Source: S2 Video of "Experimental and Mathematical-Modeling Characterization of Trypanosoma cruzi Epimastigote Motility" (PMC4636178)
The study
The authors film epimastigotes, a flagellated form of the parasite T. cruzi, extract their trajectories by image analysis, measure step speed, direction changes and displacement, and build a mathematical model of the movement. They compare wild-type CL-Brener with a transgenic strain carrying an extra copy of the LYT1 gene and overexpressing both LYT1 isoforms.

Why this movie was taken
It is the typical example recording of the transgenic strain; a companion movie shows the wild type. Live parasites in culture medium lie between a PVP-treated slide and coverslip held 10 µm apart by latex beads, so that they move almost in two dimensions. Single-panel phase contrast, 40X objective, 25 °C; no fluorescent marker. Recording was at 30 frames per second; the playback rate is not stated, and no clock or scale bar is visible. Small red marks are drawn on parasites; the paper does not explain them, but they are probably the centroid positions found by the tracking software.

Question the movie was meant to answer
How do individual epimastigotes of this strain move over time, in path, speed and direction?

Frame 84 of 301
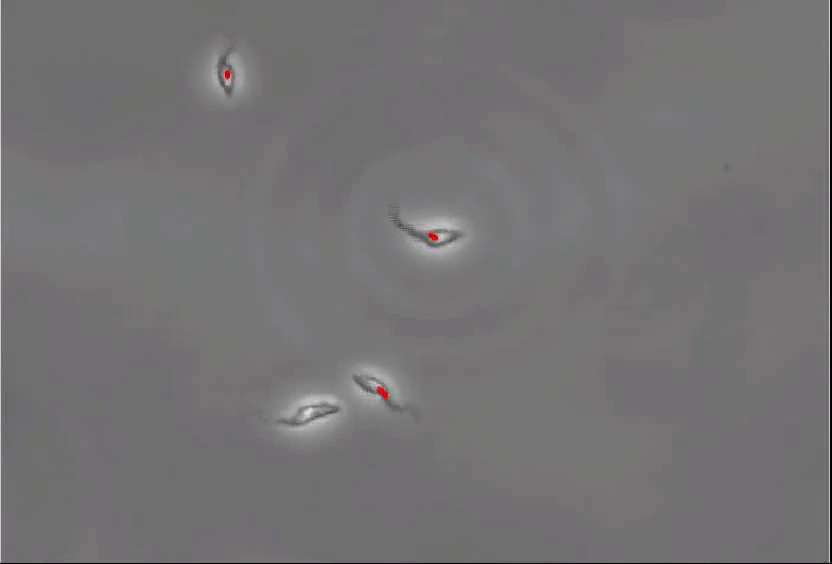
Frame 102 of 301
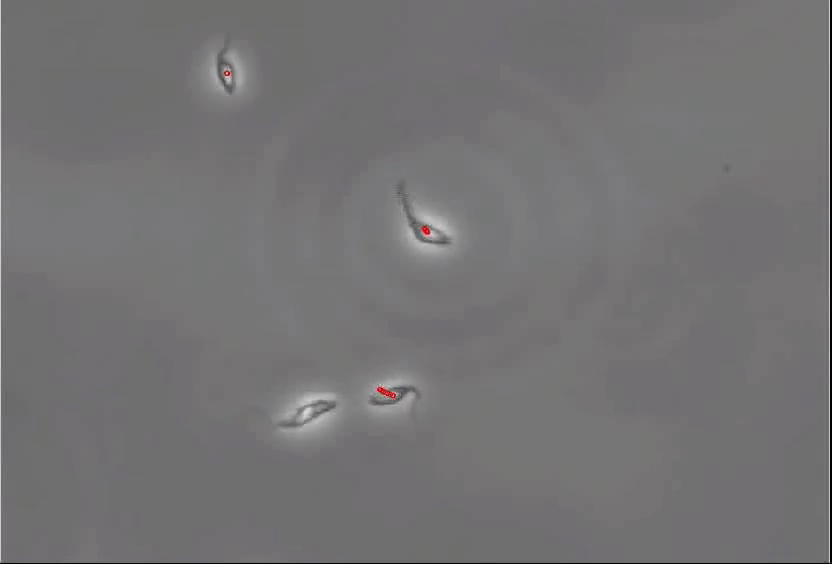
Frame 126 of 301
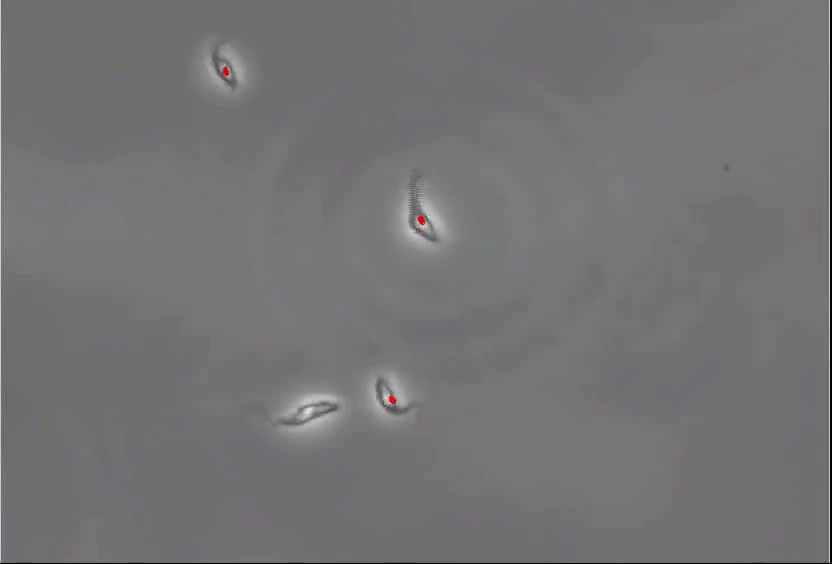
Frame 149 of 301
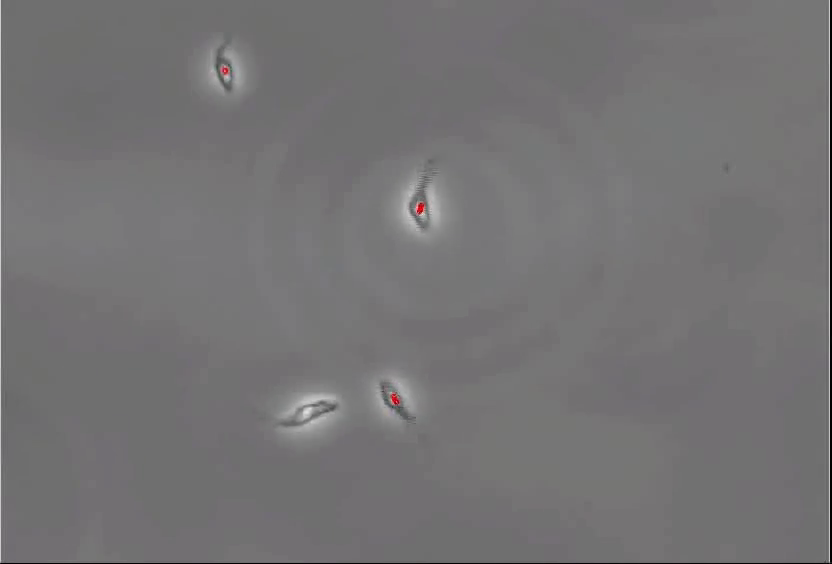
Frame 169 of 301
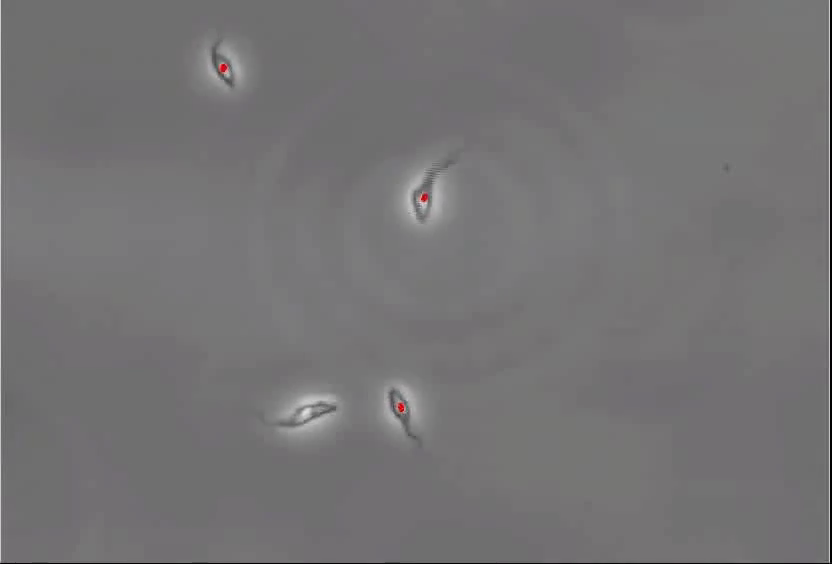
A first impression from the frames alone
The large bends form a repeating slow cycle of about 2.9 s. The notes treat each swing separately, but together they repeat in the same order. The body lies nearly level with the flagellum hooked to one side (about frames 102, 190, 275). The flagellum then snaps to the other side while the body turns steep (about 106-118, 196-200, 279-283). It stays there, comes into line, and hooks again. Successive snaps are about 83-86 frames apart, near 2.9 s at 30 fps, far slower than the fast beat. Relaxation is less regular (near 84, 141 and 229). Inference: either the cell rolls slowly about its long axis carrying a fixed bend, which projects first to one side and then the other, or a slow process alternates the bend bias across the axoneme. Three repeats of the snap in one cell could still be chance.

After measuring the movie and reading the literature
One parasite reverses its flagellar bend three times
One of three tracked Chagas parasites in this recording swung its body through 44 to 76 degrees three times in ten seconds, each time as a hooked flagellum let go and bent the other way; the spacing of about 2.8 seconds rests on only two intervals, so a rhythm is not shown.

Two tests that the claim needs cannot be run: a longer record to test the rhythm, and a second focal plane to separate roll from true bend reversal. The tests that could be run mostly went against a rhythm and only partly supported my mechanism.

What is seen is clear. One epimastigote of three tracked at first wobbles with its fast beat, about 9 Hz. Later the wobble fades, the flagellum holds a large hook on the clockwise side while the body swings nearly level, and then within a few frames the hook is lost, the opposite bend appears nearer the cell and the body turns steep. This happens in three of three events, fastest at frames 113, 198 and 280, so 85 and 82 frames apart, or 2.8 and 2.7 s. The body swings 76, 48 and 44 degrees in the measured windows.

The rhythm is not established. There are two intervals. The autocorrelation at 85 frames is 0.29 (p 0.04-0.06 against noise of similar memory) and weaker for the flagellum; the returns are uneven. Intervals this alike occur by chance in 2-6% of cases before counting the choice of cell. The other two tracked cells lack it: one keeps a single-sided bend and turns steadily through 324 degrees, the other hardly turns. A wild-type cell shows a long-held hook but no cycle, though tracking was poor when it tipped.

The cause is untested. A steady roll would give a smooth change, whereas the switches are step-like with long dwells, but irregular roll or brief sticking to the glass remains possible. I expected the hook to move outward before each reversal. The measured reach grew in events 1 and 2 and hardly in event 3, and depended on threshold; direct wave timing failed. I therefore lowered my preferred reading, slow or stalled reorienting bends in a tumbling cell, to about one half.

That reading is a known kind of behaviour. Epimastigotes are stated to switch to a slower asymmetric base-to-tip beat that reorients them, and in Leishmania the switch begins with a wave that stalls, reverses and creeps to the tip. Those beats run near 5-6 Hz, so only the seconds-long timing in one cell would be new, and the 2012 epimastigote paper was not available to read. The source paper measures an unsigned flagellar angle, pooled velocities and random exit from tumbling, and reports no such sequence.

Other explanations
1) Roll of a cell carrying a fixed bend: about 20%. For: the distal flagellum often fades, and the wild-type cell clearly tips out of plane, so 10 micrometres is room enough. Against: a step-like change (frame 196 to 198) with long dwells, and fast beating inside the first interval. No test here separates irregular roll from bend reversal; one focal plane cannot. 2) Slow oscillator alternating bend bias: about 10%. For: intervals 85 and 82. Against: two intervals, weak autocorrelation, uneven returns, a fast bout inside the first interval but much less in the second, 2 of 3 tracked cells without it. 3) Transient sticking of tip or body to glass with snap release: about 15%. For: net movement is only 65 px, about two body lengths, in 10 s (body template 32 px). Against: PVP-treated glass, body keeps drifting. Not tested. 4) Image artefact: below 2%; no repeated frames, shapes plain in raw frames. Remainder: unlisted causes.

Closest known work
Nearest: PMC6737910 (opened, passages): states, citing Ballesteros-Rodea 2012, that T. cruzi epimastigotes can switch from a near-planar tip-to-base beat to a lower-frequency asymmetric base-to-tip beat that reorients the cell; 6 Hz is given for L. major. Same: stage, large bends, reorientation, switching with the fast beat. Left as new: only a seconds-long version seen three times in one cell. PMC7595685 (opened): in Leishmania the switch starts with a wave that stalls, reverses and creeps to the tip; base-to-tip beat about 5 Hz, fixed polarity. Same: a slow outward bend is a published stage. Differs: species, time scale. PMC8777028 (opened, passages): persistent and tumbling epimastigotes, more tumbling in a trypanin mutant; no slow cycle in the passages read. PMC5308837 (opened, passages): cell curvature and rotation while swimming, relevant to the roll rival. PMC10128032 (abstract only): amastigote quasiperiodic beating, another stage. Ballesteros-Rodea 2012 was not found in two searches and not read; it could already contain this.

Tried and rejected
Threshold-and-fill segmentation and midline tracing failed because red marks and interlace combing broke the outline. Two template runs had a wrong anchor or a normalisation fault. Wave direction by angle along arcs was inconclusive: signal missing in 32-94% of frames at 20-28 px, lags often at or near the search limit. The first hook-reach run stopped on an error; the repaired run supports outward motion in 2 of 3 events and depends on threshold. The unmarked cell could not be tracked. Wild-type tracking gave no cycle but was unreliable when the cell tipped. Not runnable here: a record of a minute or more, focal series or fiducial to test roll, more cells.

